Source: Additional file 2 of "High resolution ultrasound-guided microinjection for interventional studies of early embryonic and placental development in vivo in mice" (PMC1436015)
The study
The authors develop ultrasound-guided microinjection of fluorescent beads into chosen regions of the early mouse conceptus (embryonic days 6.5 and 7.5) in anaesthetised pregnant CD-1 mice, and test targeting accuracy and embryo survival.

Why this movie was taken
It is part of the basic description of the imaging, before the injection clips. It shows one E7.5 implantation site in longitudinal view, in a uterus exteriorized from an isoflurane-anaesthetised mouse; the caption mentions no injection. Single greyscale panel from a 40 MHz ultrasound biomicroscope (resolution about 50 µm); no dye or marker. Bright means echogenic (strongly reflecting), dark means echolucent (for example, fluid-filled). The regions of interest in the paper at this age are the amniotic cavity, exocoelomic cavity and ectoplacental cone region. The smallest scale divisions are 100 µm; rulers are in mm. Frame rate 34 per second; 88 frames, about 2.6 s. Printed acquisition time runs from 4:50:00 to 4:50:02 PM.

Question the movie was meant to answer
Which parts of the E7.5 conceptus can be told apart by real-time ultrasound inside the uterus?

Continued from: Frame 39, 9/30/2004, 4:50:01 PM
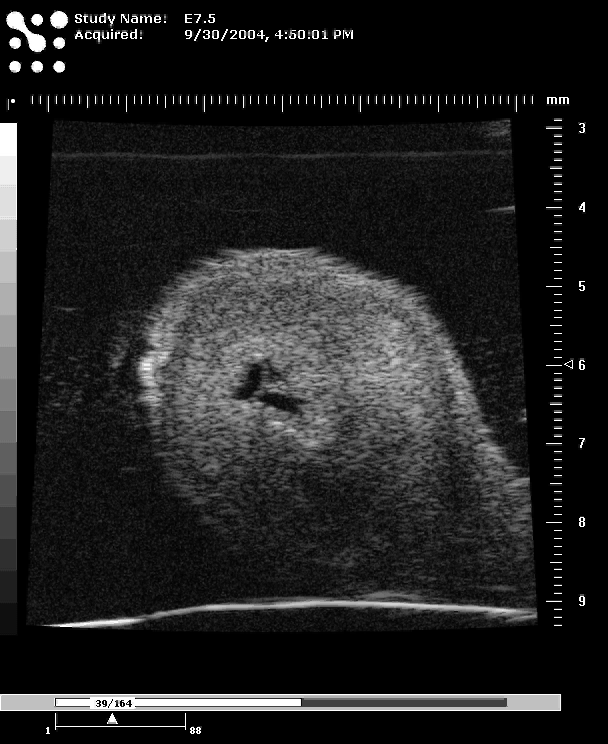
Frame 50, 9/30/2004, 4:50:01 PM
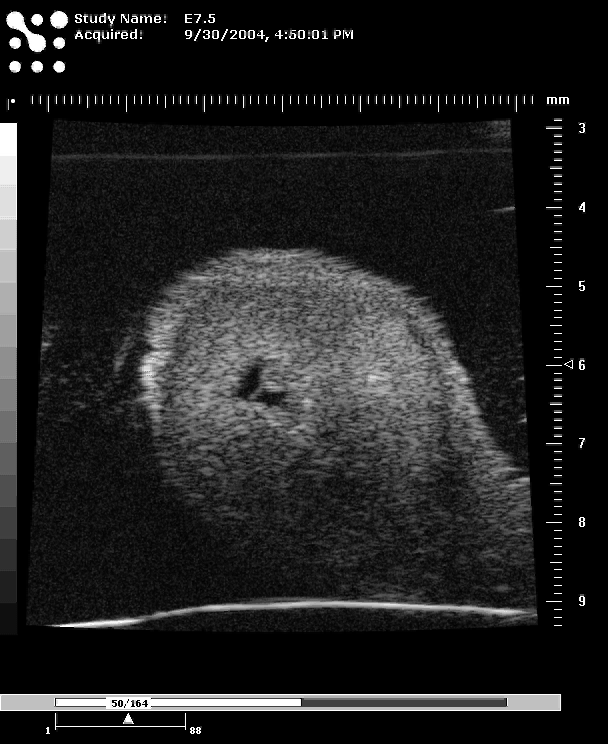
The implantation site has reached the quiet pause in height, but it is probably still sliding through the ultrasound slice. Over about a third of a second, the upper uterine rim, the cavities and the boundary beneath the uterus stay at nearly the same level, while the internal anatomy changes progressively. The presumed exocoelom loses the end of its lower lumen nearest the ectoplacental reflectors, shortening from about 0.6 to 0.35–0.4 mm, and those reflectors break up. Its dim upper limb disappears, so the presumed amnion and the echogenic tissue that bounded the limb merge with the surroundings. The presumed amniotic chamber keeps its clear arm, slightly shortened.

The decidua gains a new reflector, and a darker band emerges beneath the uterine rim on the same flank. Such widespread change at steady height, in decidua and conceptus alike, favours a slice nearing the cavity edge, through slow uterine drift or probe movement. A local contraction is less likely but not excluded, since the flank contour also changes.

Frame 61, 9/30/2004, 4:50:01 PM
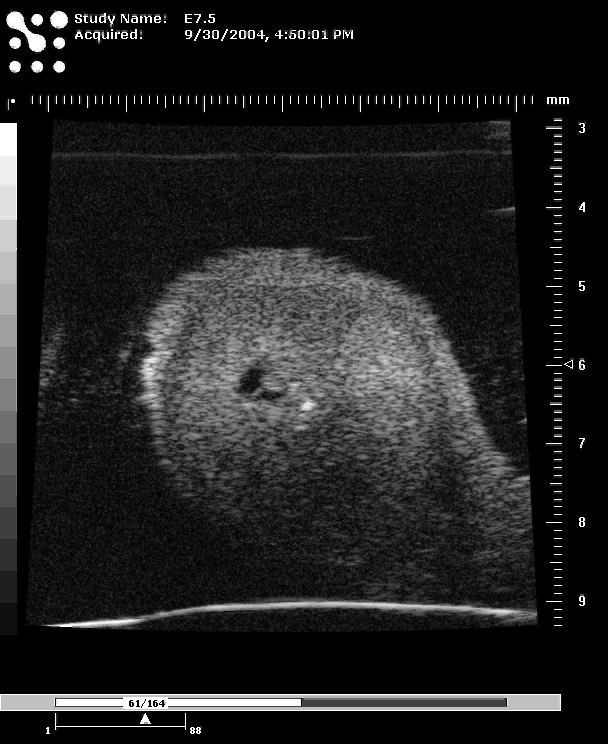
The implantation site is probably still drifting slowly across the ultrasound slice during the mother's pause between breaths. Over about a third of a second, the uterine rim and the boundary beneath the uterus hold their height, yet the anatomy inside keeps changing, fastest in the first half and then nearly levelling off.

The presumed exocoelom thins and shortens to roughly 0.3 mm, while the presumed amniotic chamber loses its oblique tip and looks rounder. Fluid passing between them this fast is unlikely; the slice is more probably grazing their edges. Beside the exocoelom, a compact ectoplacental reflector brightens sharply and then persists, so it is probably a real tissue interface entering the slice at a favourable angle, although its identity is open.

The decidua's recent reflector and the dark band under its flank rim fade, so they mark local structures crossed in passing rather than lasting change. Slow myometrial activity could contribute to the drift, but no clear squeezing shows.

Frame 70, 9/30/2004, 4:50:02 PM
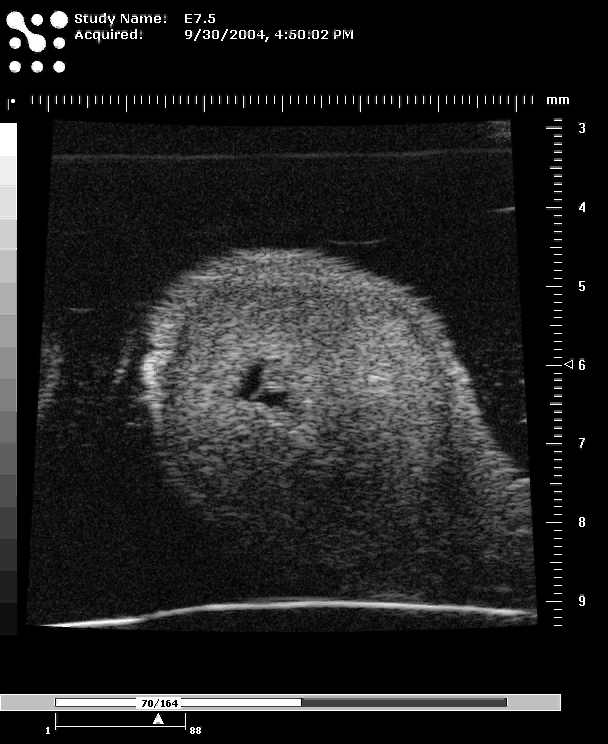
The implantation site pauses and then shifts abruptly, most probably across the ultrasound slice, reversing part of the earlier drift. For roughly 0.15 s its anatomy barely changes; over the next 0.1 s the presumed exocoelom lengthens again from about 0.25 to 0.4 mm, and the presumed amniotic chamber regains its oblique tip. The view does not just resemble an earlier one: cavities and decidual texture together return almost exactly to those of 0.6 s before. Such retracing strongly supports an intact conceptus cut at different levels, rather than fluid lost and restored.

The compact reflector in the presumed ectoplacental region fades as the cavities return, so it was probably a small interface confined to the other plane, not a lasting change. The earlier decidual reflector reappears on the same flank. The uterine crest and the boundary beneath stay nearly level, so a new breath is not shown; uterine or probe movement across the slice could do this.

The two chambers almost meet at one corner, where only a faint septum lies between them. The presumed amnion is probably near the resolution limit there, so they cannot be said to communicate.

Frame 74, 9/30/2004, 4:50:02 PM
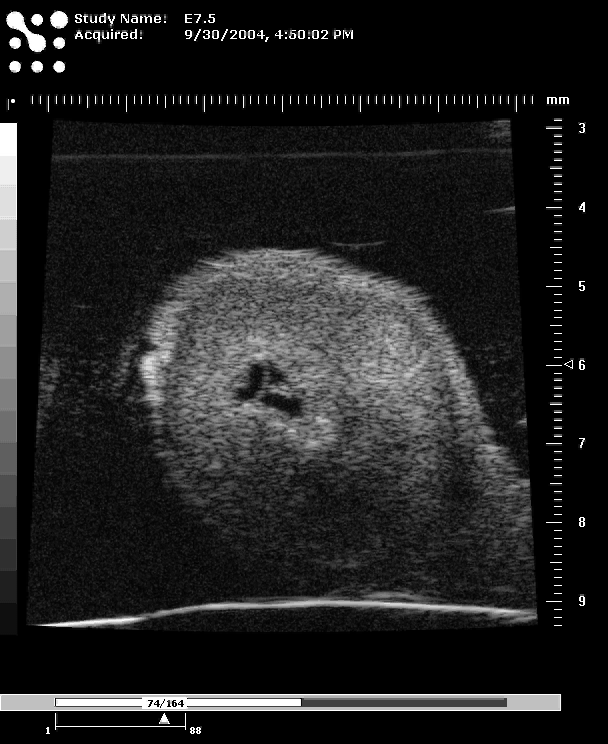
The implantation site is still shifting back across the ultrasound slice, retracing its earlier drift: the view is now close to the one seen as the breath was receding. Over about 0.12 s, the lower lumen of the presumed exocoelom becomes a broader, sharper fluid space. The exocoelom's upper limb reopens beside the presumed amniotic chamber, first faintly and then clearly, with echogenic tissue again dividing limb from lumen. The ectoplacental reflectors rebuild a ring-like cluster around a less echogenic core. Cavities, ring and decidual texture returning together support an intact conceptus cut at another level, not fluid moving or blood filling.

The presumed amnion is back as a fine strand between the two chambers, which weakens any idea that they communicate. The echogenic tissue lies on the exocoelomic side, at the position of the earlier rounded projection; it is probably real tissue, but too small to identify at this resolution.

The uterine crest and the boundary beneath barely change height, while the flank contour changes along with the slice. Sideways slip of the uterus, from maternal movement or weak myometrial activity, is plausible, as is probe movement; a second breath is still not shown.

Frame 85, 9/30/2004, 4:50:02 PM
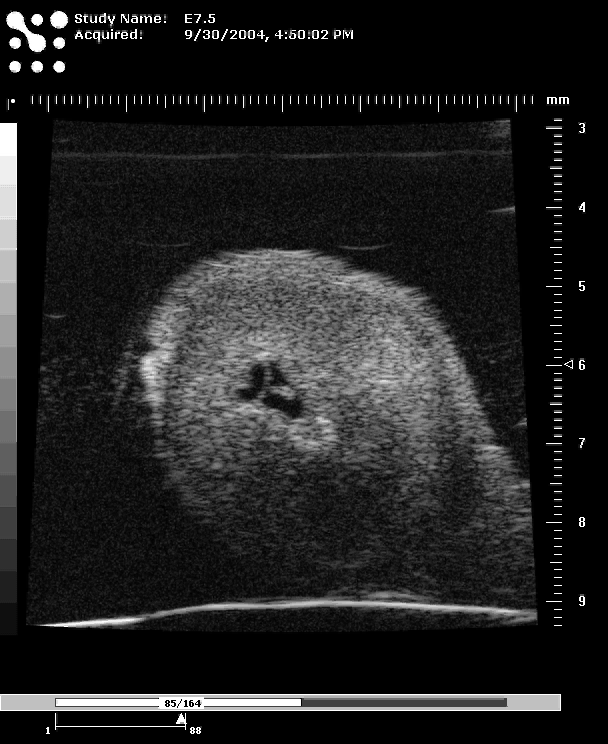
The implantation site comes to rest in a new slice position, having slipped back past its post-breath view to one close to that seen early in the lift. Most of the change falls in roughly the first 0.1 s; afterwards the anatomy is nearly constant, and the uterine crest and the boundary beneath hold their height. No second breath or squeezing contraction shows, so the sideways slip has probably stopped.

The presumed exocoelom broadens, and its upper limb darkens into clear fluid beside the thin, now continuous presumed amnion. The presumed ectoplacental reflectors sharpen into a ring around a less echogenic core, which then persists. That makes the ring more likely to be real anatomy, though a blood space and an ectoplacental cavity remnant remain equally possible.

A small rounded echo again sits between the exocoelom's upper limb and lower lumen. It has the place and shape of the earlier oval projection, and the tissue around it matches too, so it is most probably the same structure; allantois, chorion and amniotic fold still cannot be separated. Real-time ultrasound thus distinguishes the fluid compartments, their partition and the reflective pole, but not embryonic layers.

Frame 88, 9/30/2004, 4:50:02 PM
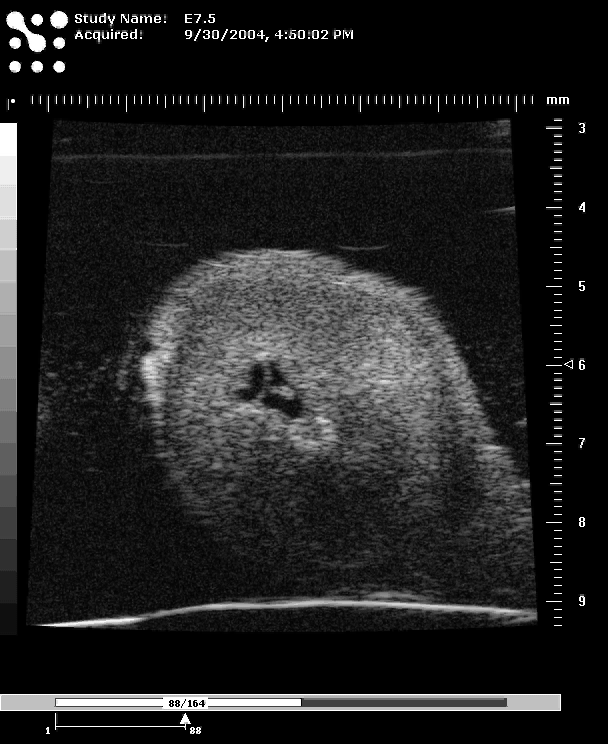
The implantation site did not visibly change over this last 0.1 s or so. The uterus stays at rest after its sideways slip: its crest, its flank and the boundary beneath hold position, with no sign of a new breath or contraction.

The presumed amniotic chamber, the thin presumed amnion, the exocoelom's upper limb and lower lumen with the small rounded echo between them, and the ectoplacental ring all keep their outlines. Their stability while the uterus is still supports the earlier reading that the rapid changes came from the slice moving through an intact conceptus, rather than from fluid shifts or tissue remodelling. The unchanging ring again gives no evidence of blood flow, though slow flow could go unseen in greyscale.

The chamber names remain inferred from anatomy. Only one breath-like cycle was seen, and no other has followed in the 1.8 s since its peak. Breathing slower than about 33 per minute would fit, near the low end of the 30–60 per minute typical of mice under isoflurane [PMC6154312], but no rate can be derived from one cycle.

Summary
An E7.5 conceptus develops inside maternal decidua, where fluid cavities and thin membranes organise the embryo and trophoblast reaches toward maternal blood. At 0 s a thin curved partition, probably the amnion, spans fluid-filled space beside a reflective, presumably ectoplacental pole.

The site kept its height at first, slipping only slowly across the slice. At about 0.56 s (frame 20) uterus and conceptus began rising together, peaking nearly 0.5 mm up at 0.76 s (frame 27). They were sinking from 0.79 s (frame 28) and back near resting height by about 1.1 s (frame 39). The boundary beneath the uterus moved with them and rim-to-cavity depth held, so a maternal breath is the simplest cause and contraction is unlikely. Similar brief lifts recur about every 2 s in two of the study's injection clips. No tilt of the site is established.

At steady height the cavities then appeared to shrink (1.44 s, frame 50; smallest about 1.8–1.9 s) and recovered by 2.56 s (frame 88). The recovery retraced the loss: frame 70 reproduces frame 50, decidual texture included. This is strong evidence of an intact conceptus slipping through the slice and back, driven by maternal, uterine or probe movement. Neither growth nor blood flow was shown.

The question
The movie answers it partly. Fluid compartments, the partition between them, the reflective pole, decidua and uterine rim can be told apart in real time, best in frames 1, 21 and 88. Two main chambers persist in frames 30 and 50, although the slice distorts their size and shape. In frames 30 and 88 the presumed exocoelom looks divided in two, an upper limb beside the partition and an elongated lower lumen, because a tissue projection crosses it. Naming the chambers exocoelomic and amniotic, and the pole ectoplacental cone, rests on anatomy and orientation. Other ultrasound work on day 7 distinguished proamniotic, ectoplacental and exocoelomic cavities without reliably identifying the embryo [PMC4037759], so one chamber here could be an ectoplacental cavity, making the partition chorion. Germ layers, the embryo's outline and the trophoblast–decidua border are not resolved at about 50 µm. Frame 50 shows that a single slice can mislead about compartment size.

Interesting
1. A rounded echo projects into the presumed exocoelom in frames 18 to 24 and returns in frame 88, when the surrounding tissue again matches the earlier slice. It could be an allantoic bud, or a fold of amnion or chorion. I am fairly confident that it is tissue and the same structure both times, but not of its identity. Three-dimensional ultrasound followed by matched serial histology would test this.

2. The presumed ectoplacental reflectors form a ring around a less echogenic core, clear in frame 21 and again in frame 88. The core could be a maternal blood space or an ectoplacental cavity remnant. Confidence in a real structure is moderate, in its identity low. Microbubbles in maternal blood, high-frequency Doppler and histology could separate these.

3. The cavities changed shape at steady height after the breath (frames 39 to 78) and then recovered along the same path. Confidence in slice slip is high; what drove it is unknown, and weak myometrial activity is only one possibility. Recording with respiratory gating, a fixed probe and volume imaging, with and without a uterine relaxant, would test it.

